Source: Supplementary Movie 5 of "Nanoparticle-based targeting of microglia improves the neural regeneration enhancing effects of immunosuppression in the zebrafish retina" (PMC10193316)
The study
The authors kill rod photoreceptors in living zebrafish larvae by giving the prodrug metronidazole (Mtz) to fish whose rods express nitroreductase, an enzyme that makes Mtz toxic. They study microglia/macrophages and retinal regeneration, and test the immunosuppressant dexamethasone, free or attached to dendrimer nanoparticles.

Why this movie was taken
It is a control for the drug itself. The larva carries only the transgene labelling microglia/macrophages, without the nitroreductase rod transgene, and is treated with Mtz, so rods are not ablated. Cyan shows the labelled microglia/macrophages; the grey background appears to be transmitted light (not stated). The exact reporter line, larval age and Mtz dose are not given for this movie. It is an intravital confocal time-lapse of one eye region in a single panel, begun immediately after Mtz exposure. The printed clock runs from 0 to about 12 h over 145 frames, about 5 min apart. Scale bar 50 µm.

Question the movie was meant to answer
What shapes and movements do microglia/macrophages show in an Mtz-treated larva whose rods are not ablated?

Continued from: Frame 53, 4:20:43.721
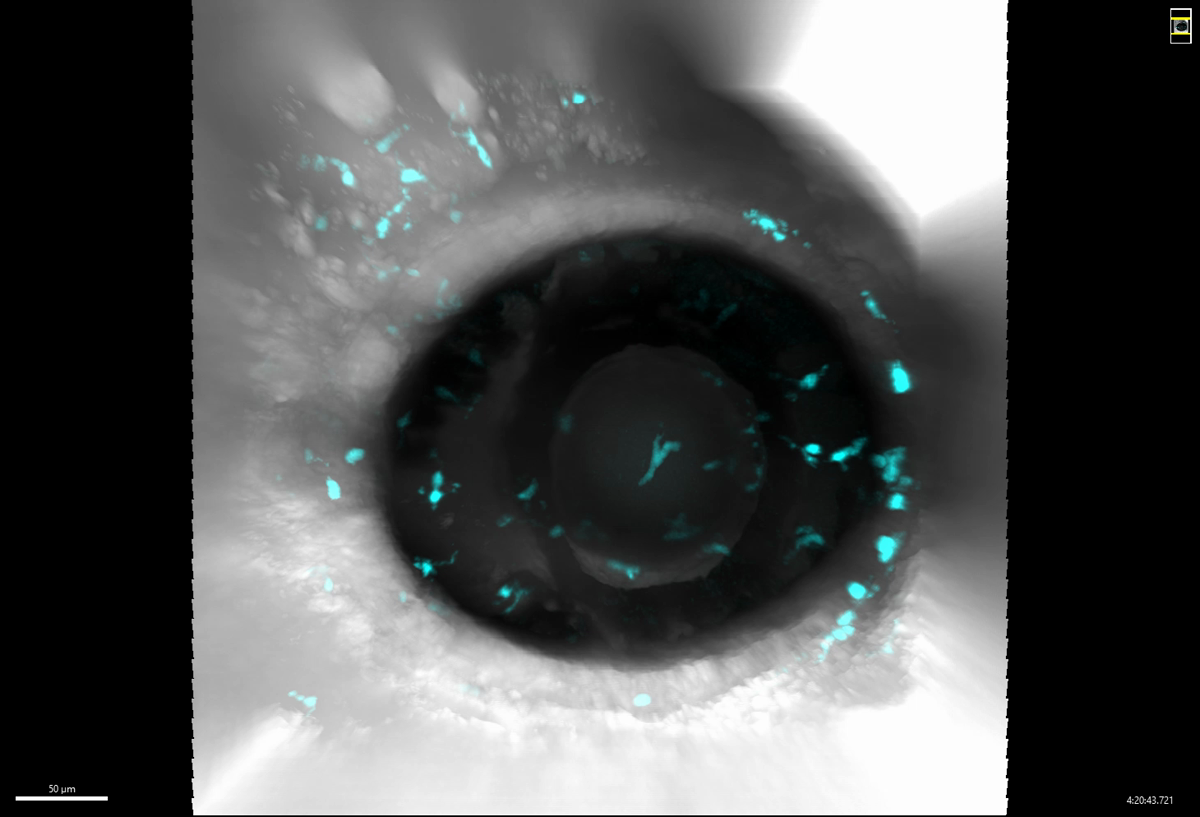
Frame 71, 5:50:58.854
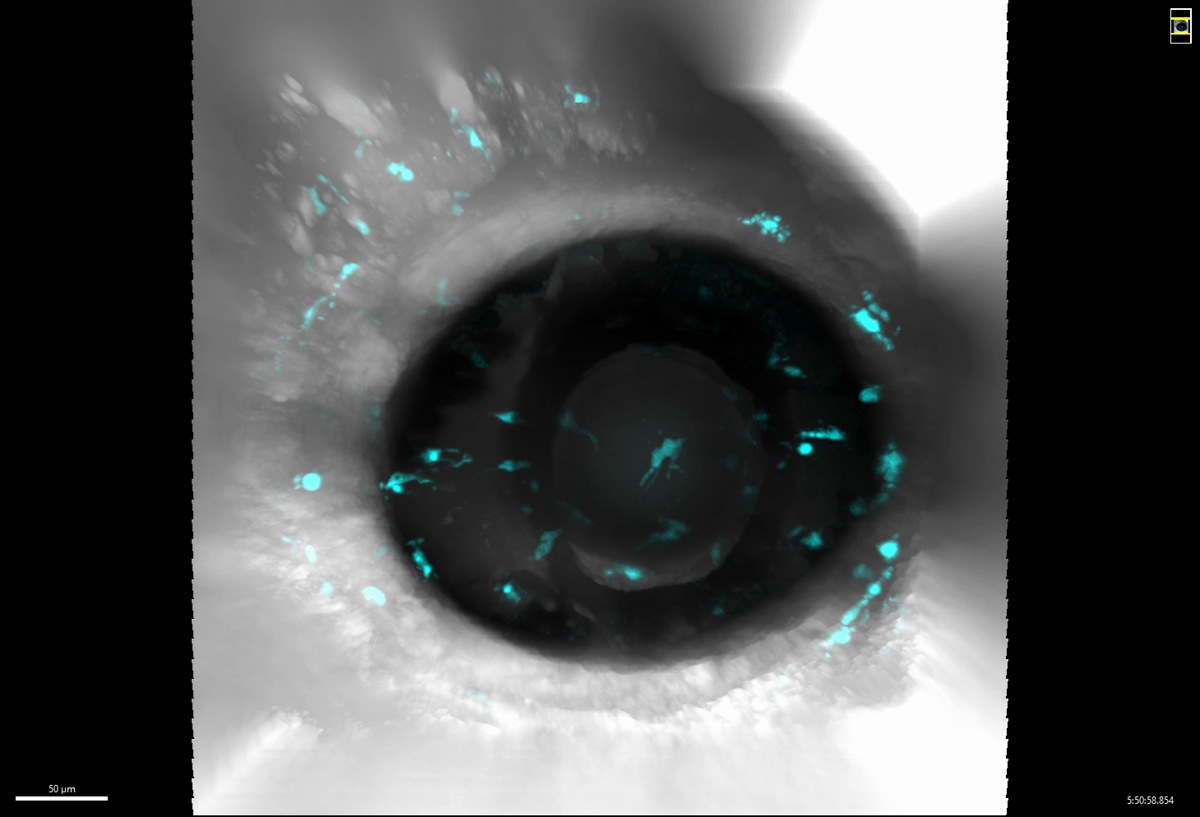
The macrophage-like crawler on the eye's margin moves in bursts, so its earlier dash was one phase of stop-and-go patrol. It advances about 18 µm by 4:45, nearly halts until 5:20, then covers about 20 µm within 10 minutes and reaches a thin neighbour. It next doubles back and settles against it; by 5:50 the two form one large branched signal and cannot be told apart. A dimmer body appears behind the crawler at 4:40, probably having left the crowded group, and stays on that stretch. Within the group, a compact body is no longer distinct by the end, by flattening, overlap or possibly uptake. Other rounded cells farther along stretch into a beaded strand, so rounding was reversible.

Beside the lens, the paired likely microglia extend a long process, withdraw it and draw together, but remain two bodies: one round, the other elongated. The cell over the lens shortens its tail and sprouts fine processes without moving its body.

Across the lens, a bright cell appears at the margin with processes reaching inward, perhaps entering from outside or another depth. Several branched cells also become visible nearby, but they stay scattered, without a rod-directed response.

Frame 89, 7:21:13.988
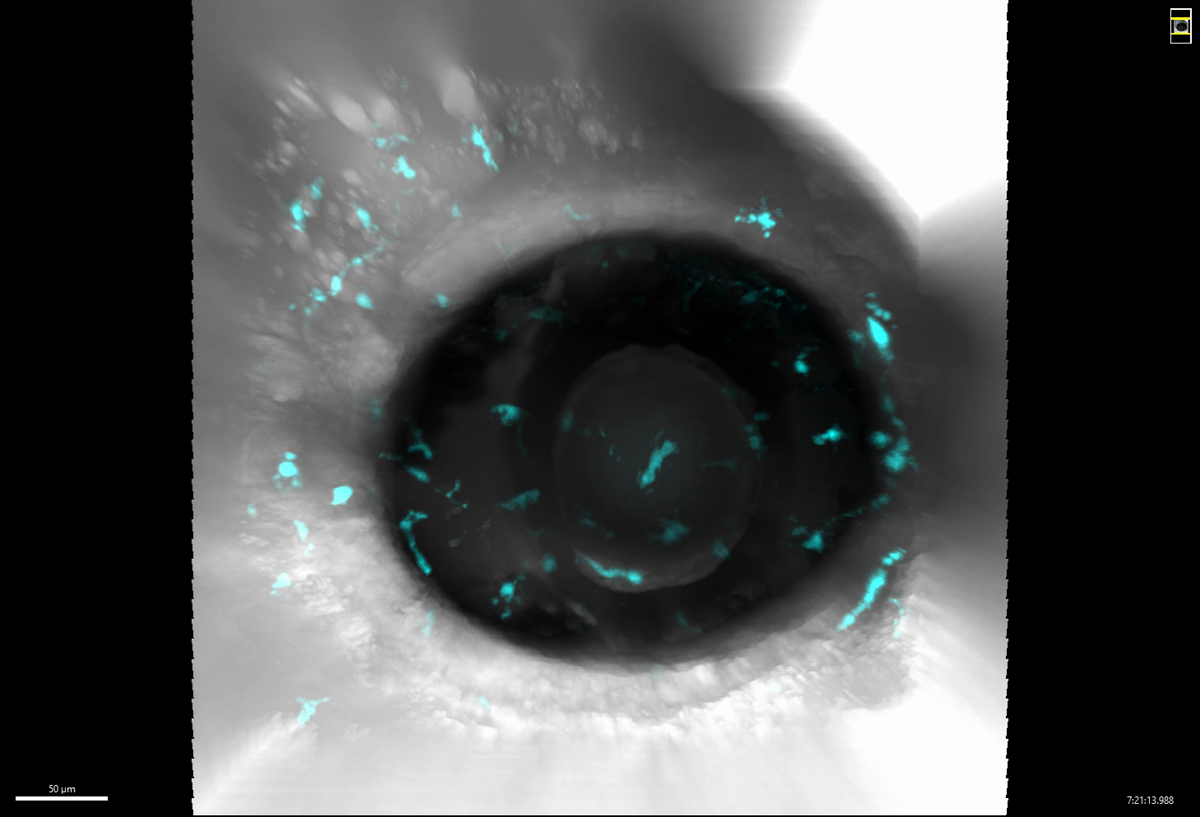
Likely microglia within the eye keep switching between compact and extended shapes. In the pair beside the lens, the round body stretches out at 6:11 and is no longer distinct by 6:16, leaving one bright cell. Fine processes fan out around it, most clearly at 6:35 to 6:50, and are then mostly drawn in. The stretching suggests that the round partner flattened and spread, so some of these processes may be its own. Overlap, loss from the imaged depth or uptake remain possible, but no round inclusion is seen.

Across the lens, the cell that appeared at the margin stretches a long process inward by 6:21; by 7:21 only shorter branched pieces mark that region. Nearby, a compact cell is replaced within the last 15 minutes by a strand about 30 µm long, probably by spreading along the margin, though a neighbour may contribute.

On the rim, a rounded macrophage-like cell meets the beaded chain, and the group tightens into one elongated signal about 50 µm long, so separate cells can no longer be counted. Outside the eye, a rounded cell travels roughly 65 µm between 6:11 and 7:21, toward another rounded cell lying near the margin. The cell over the lens barely shifts its body. Seven hours in, changes remain asynchronous, without rod-directed gathering.

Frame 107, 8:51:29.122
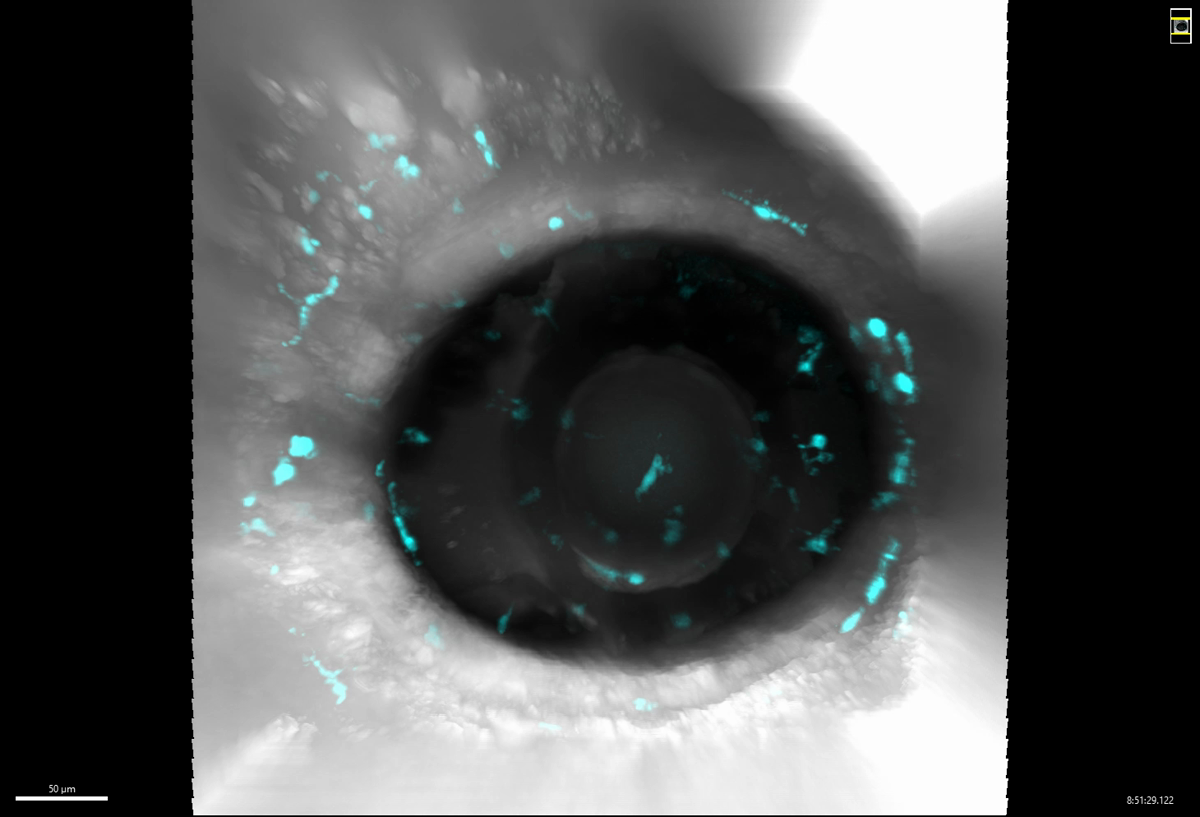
Macrophage-like cells on the eye's margin keep alternating crawling with pauses. A compact cell appears on one stretch of rim by 7:51, rounds up and drifts slowly, then covers about 35 µm between 8:21 and 8:36, roughly 2.4 µm/min, before stopping. Its branched neighbour meanwhile stretches into a beaded strand about 45 µm long. Farther round, another cell probably makes a similar dash and stops about 30 µm from a bright cell; by 8:51 both are round. The tightened chain loosens into separate bodies again, so it was a temporary grouping of cells rather than fusion. Outside the eye, the two large rounded cells come together at about 8:21 to 8:31 and then stay in contact, the most lasting pairing so far; what holds them there is not visible.

Within the eye, two likely microglia beside the lens become more branched after 8:21 while their bodies stay put. One curls a process into a loop around a dark hollow, perhaps sampling or enclosing something; cargo would be unlabelled, so the loop alone cannot settle this. Across the lens, branches spread until about 7:51, then mostly vanish by retraction or loss from the imaged depth. These opposite changes on the two sides still argue against a shared response to rod death.

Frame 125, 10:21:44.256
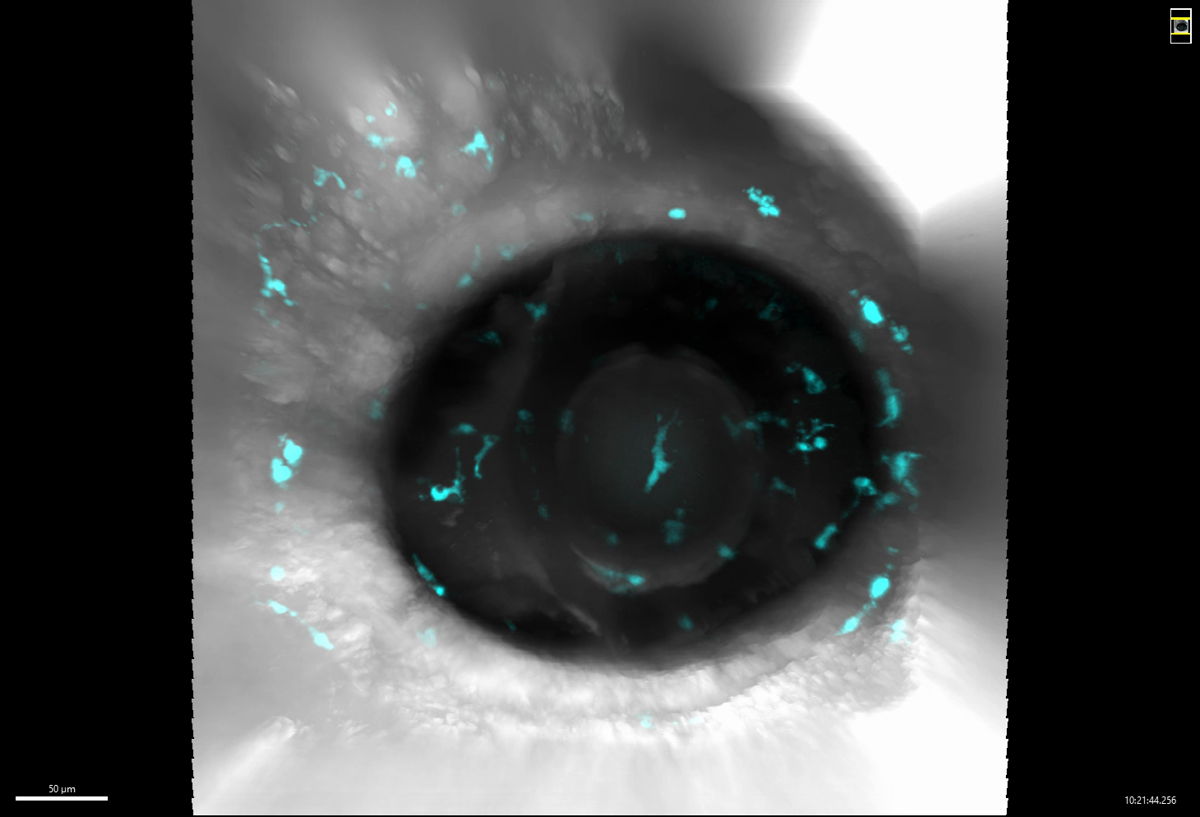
Likely microglia across the lens, where branches had mostly vanished, resume probing, so that loss was not lasting. One extends a process inward from 9:36, reaching about 45 µm by 9:51 and meeting or overlapping a neighbour. Its body stretches along this process at 10:01 to 10:11, then is compact again by 10:16, about 20 µm closer to the lens. A bent strand lies just ahead of it. The cell therefore probably moved by pulling its body along its own leading process, though a neighbour may contribute to the strand. A second cell nearby brightens from 9:51, becoming lobed, then cup-shaped with branches. The cup surrounds a dark hollow about 3 µm wide; because cargo would be unlabelled, this could be a vacuole or a membrane fold.

Near the margin on the lens's other side, a cell sends out a beaded process more than 30 µm long by 10:01. A second body stands at its far end by 10:06, and the two remain joined by a thin strand. On the rim, a round macrophage-like cell dashes about 45 µm between 9:06 and 9:21, roughly 3 µm/min, then slows and stops short of a beaded cell that has contracted. Beside the lens, the earlier loop opens after about 9:30 into lobes and branches. Activity stays scattered, with no layer-wide gathering at rods.

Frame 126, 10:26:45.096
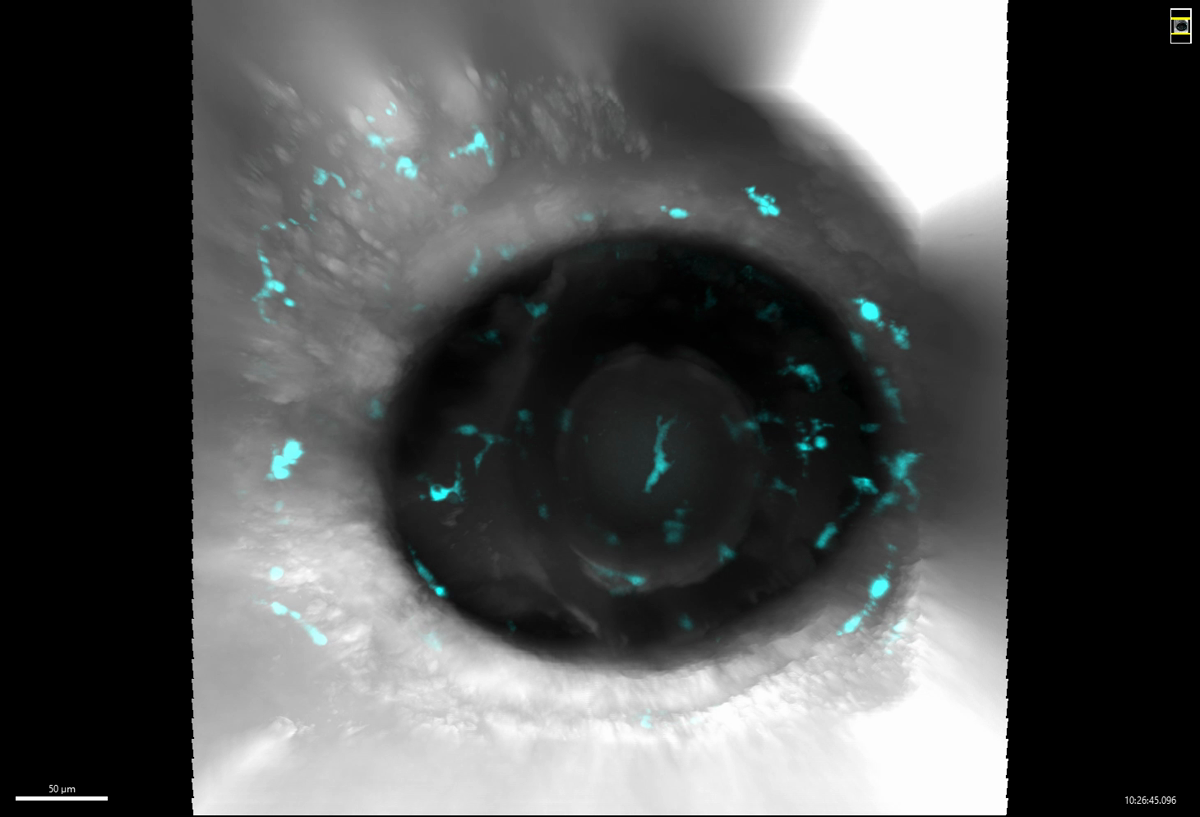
Likely microglia across the lens rework their branches within five minutes while keeping their general positions. The bent strand shortens slightly at its far end, sends a short new branch toward the lens and again appears linked to the compact body behind it, so body and strand are probably one cell. Its body has stopped advancing, and it is branching where it lies, probably by local actin assembly and retraction. The cup-shaped cell beside it keeps its curved body around the same dark hollow, which still cannot be told apart as vacuole or fold.

On the lens's other side, one cell bends its body and directs a short process inward. Near the margin, the two bodies joined by a thin strand hold their places.

On the adjoining rim, an elongated macrophage-like cell dims into a beaded trace, by thinning or leaving the imaged depth, while a bright neighbour rounds up. Outside the eye, one cell extends a side process roughly 13 µm long. The cell over the lens barely changes, and nothing suggests a shared response to dying rods.

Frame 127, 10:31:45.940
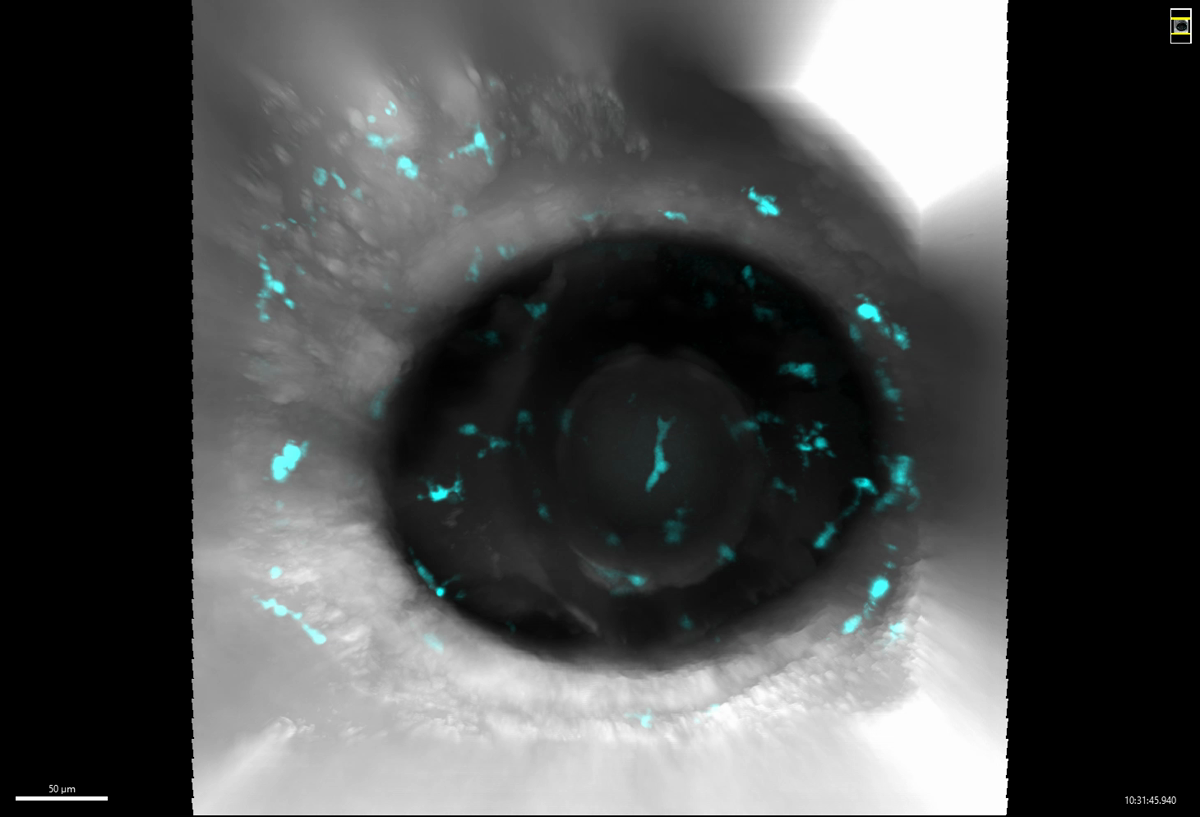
Likely microglia across the lens draw in their longest branches while their bodies hold position, so the renewed probing there was again short-lived. The bent strand loses much of its side branch, from nearly 20 to about 11 µm. Its cup-shaped neighbour shortens its longest branch by about 7 µm but still holds a notch on the same side, so the hollow has not closed or emptied in these five minutes. A hollow that lasts for several frames could be a vacuole with unlabelled contents or a standing membrane fold; the reporter cannot separate them.

Extension continues elsewhere. At the nearby eye margin, an elongated cell sends a new process roughly 12 µm inward from its rounded end, and on the lens's other side a lobed cell becomes star-shaped with short radiating processes. Near that margin, the two bodies stay linked by their thin strand. The bright rounded rim cell becomes lobed, while the cell over the lens barely changes. Retraction and extension remain local, without gathering toward rods.

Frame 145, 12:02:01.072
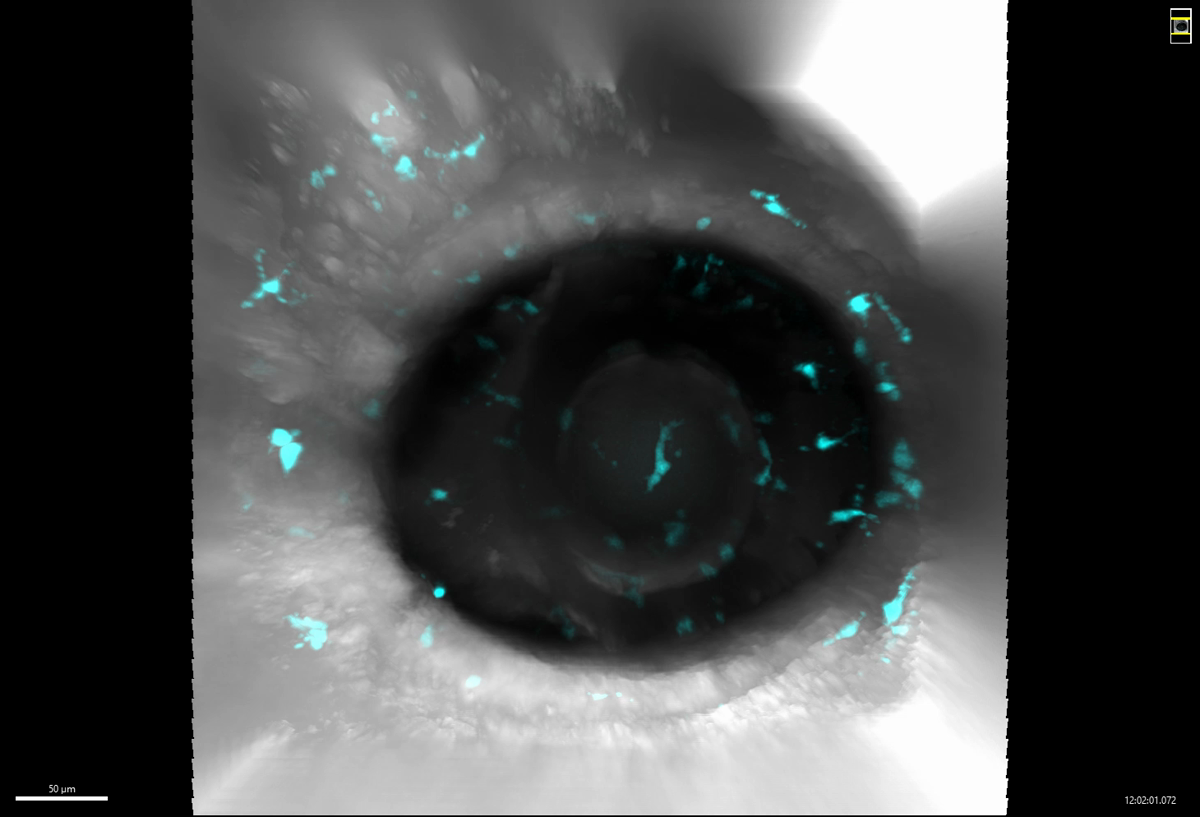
After 12 hours, the labelled cells are still remodelling and patrolling one by one, with no gathering at a rod layer. Beside the lens, the star-shaped likely microglia withdraws most of its radiating processes by about 11:00, then ends with a compact body and a new process toward the margin, roughly 15 to 20 µm long. Near the margin, the two bodies linked by a strand draw into one shorter branched signal, either a single cell pulling itself in or two overlapping. A thin strand appears along the lens border from about 11:15 and persists, while faint cells near another margin become more branched.

Across the lens, the cup-shaped cell fills its hollow by about 10:50 and rounds up, with nothing seen to be released. It and the elongated margin cell both end as small bodies, and most other signal there has faded, through retraction or loss from the imaged depth. On the rim, a bright macrophage-like cell rounds, stretches and rounds again almost in place, while others lengthen. Outside the eye, the two large rounded cells stay pressed together as one lobed mass. The cell over the lens stays anchored.

These mixed changes argue against a strong, shared response to metronidazole alone, though a mild effect cannot be excluded without an untreated larva.

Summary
Microglia and macrophages survey the eye by two means: branched cells mostly hold their bodies in place while processes extend and retract, and compact cells crawl. In this larva, whose rods should not activate metronidazole, both behaviours were seen across 12 hours.

Likely microglia around the lens remodelled independently. One sent out a process of about 25 µm within five minutes by 2:20, then had become compact by 3:50. Others lost branches and regrew them, including across the lens between 7:51 and 9:51, where one then pulled its body about 20 µm along its own process. Actin turnover probably drives this probing.

Macrophage-like cells on the eye's margin dashed at roughly 2 to 5 µm/min, paused, met, reversed and dispersed. Rounded bodies there at 4:20 had stretched into a beaded strand by 5:50. A cell over the lens, faint from about 1:30 and bright after 3:15, stayed within about 15 µm from 3:50 to the end. Outside the eye, two large rounded cells met by 8:31 and stayed together. At 12:02, compact, elongated and branched cells were all still present, without gathering into a rod layer or clearly engulfing anything.

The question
The microglia/macrophages show mixed, largely reversible shapes and local, asynchronous movements. Branched and compact cells coexist at 0:00, 2:20, 4:20, 10:21 and 12:02, and crawling is clearest along the margin. Some compact bodies last for hours, as outside the eye, but there is no population-wide switch to a rounded shape or shared movement toward rods. In the study's Movie 6, a similar view with labelled rods, most rods lie toward the eye's periphery; here, labelled area in that outer band fluctuates without a lasting rise.

The movie answers the descriptive question clearly for this one larva, but only partly shows that the drug is inert. It has no untreated fish or rod marker of its own. The study's supplement reports no significant difference in displacement, speed or sphericity between untreated and treated larvae, seven per condition. In what looks like a depth projection, retinal microglia cannot be separated from overlying macrophages. Labelled area in the inner eye also falls to roughly a third by the end, so retraction, loss from the imaged depth and weaker detection there are hard to separate.

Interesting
First, macrophage-like cells crawl both ways along the margin, while a diffuse group on one stretch persists from 0:00 to 12:02. Cells join it near 0:50 and 3:40 and seem to leave near 1:30 and 4:40, so it may be a stopping place on a patrol route. A ring-shaped vessel is known on the zebrafish eye surface [PMC4406013]. Peripheral macrophages are reported not to enter the retina even after rod death [PMC8651297], so the crawlers may say little about rods. A vessel reporter and single-cell photoconversion would test the route and the group's identity.

Second, the cell over the lens keeps its place for over eight hours while reshaping its processes. It could be a macrophage on the cornea or on the hyaloid vessels, which wrap the lens [PMC8651297]. Its persistence is fairly certain, its location unknown. Unprojected depth stacks with vessel and corneal markers would place it.

Third, rounding and cup-like shapes come and go. The cup across the lens kept a dark hollow of about 3 µm from 10:11 to about 10:46, then became solid. Unlabelled cargo would look the same as a membrane fold, so single time points could misjudge phagocytic activation in either direction. Labels for dying cells and phagosomes, compared in untreated and rod-ablated larvae, would test it.

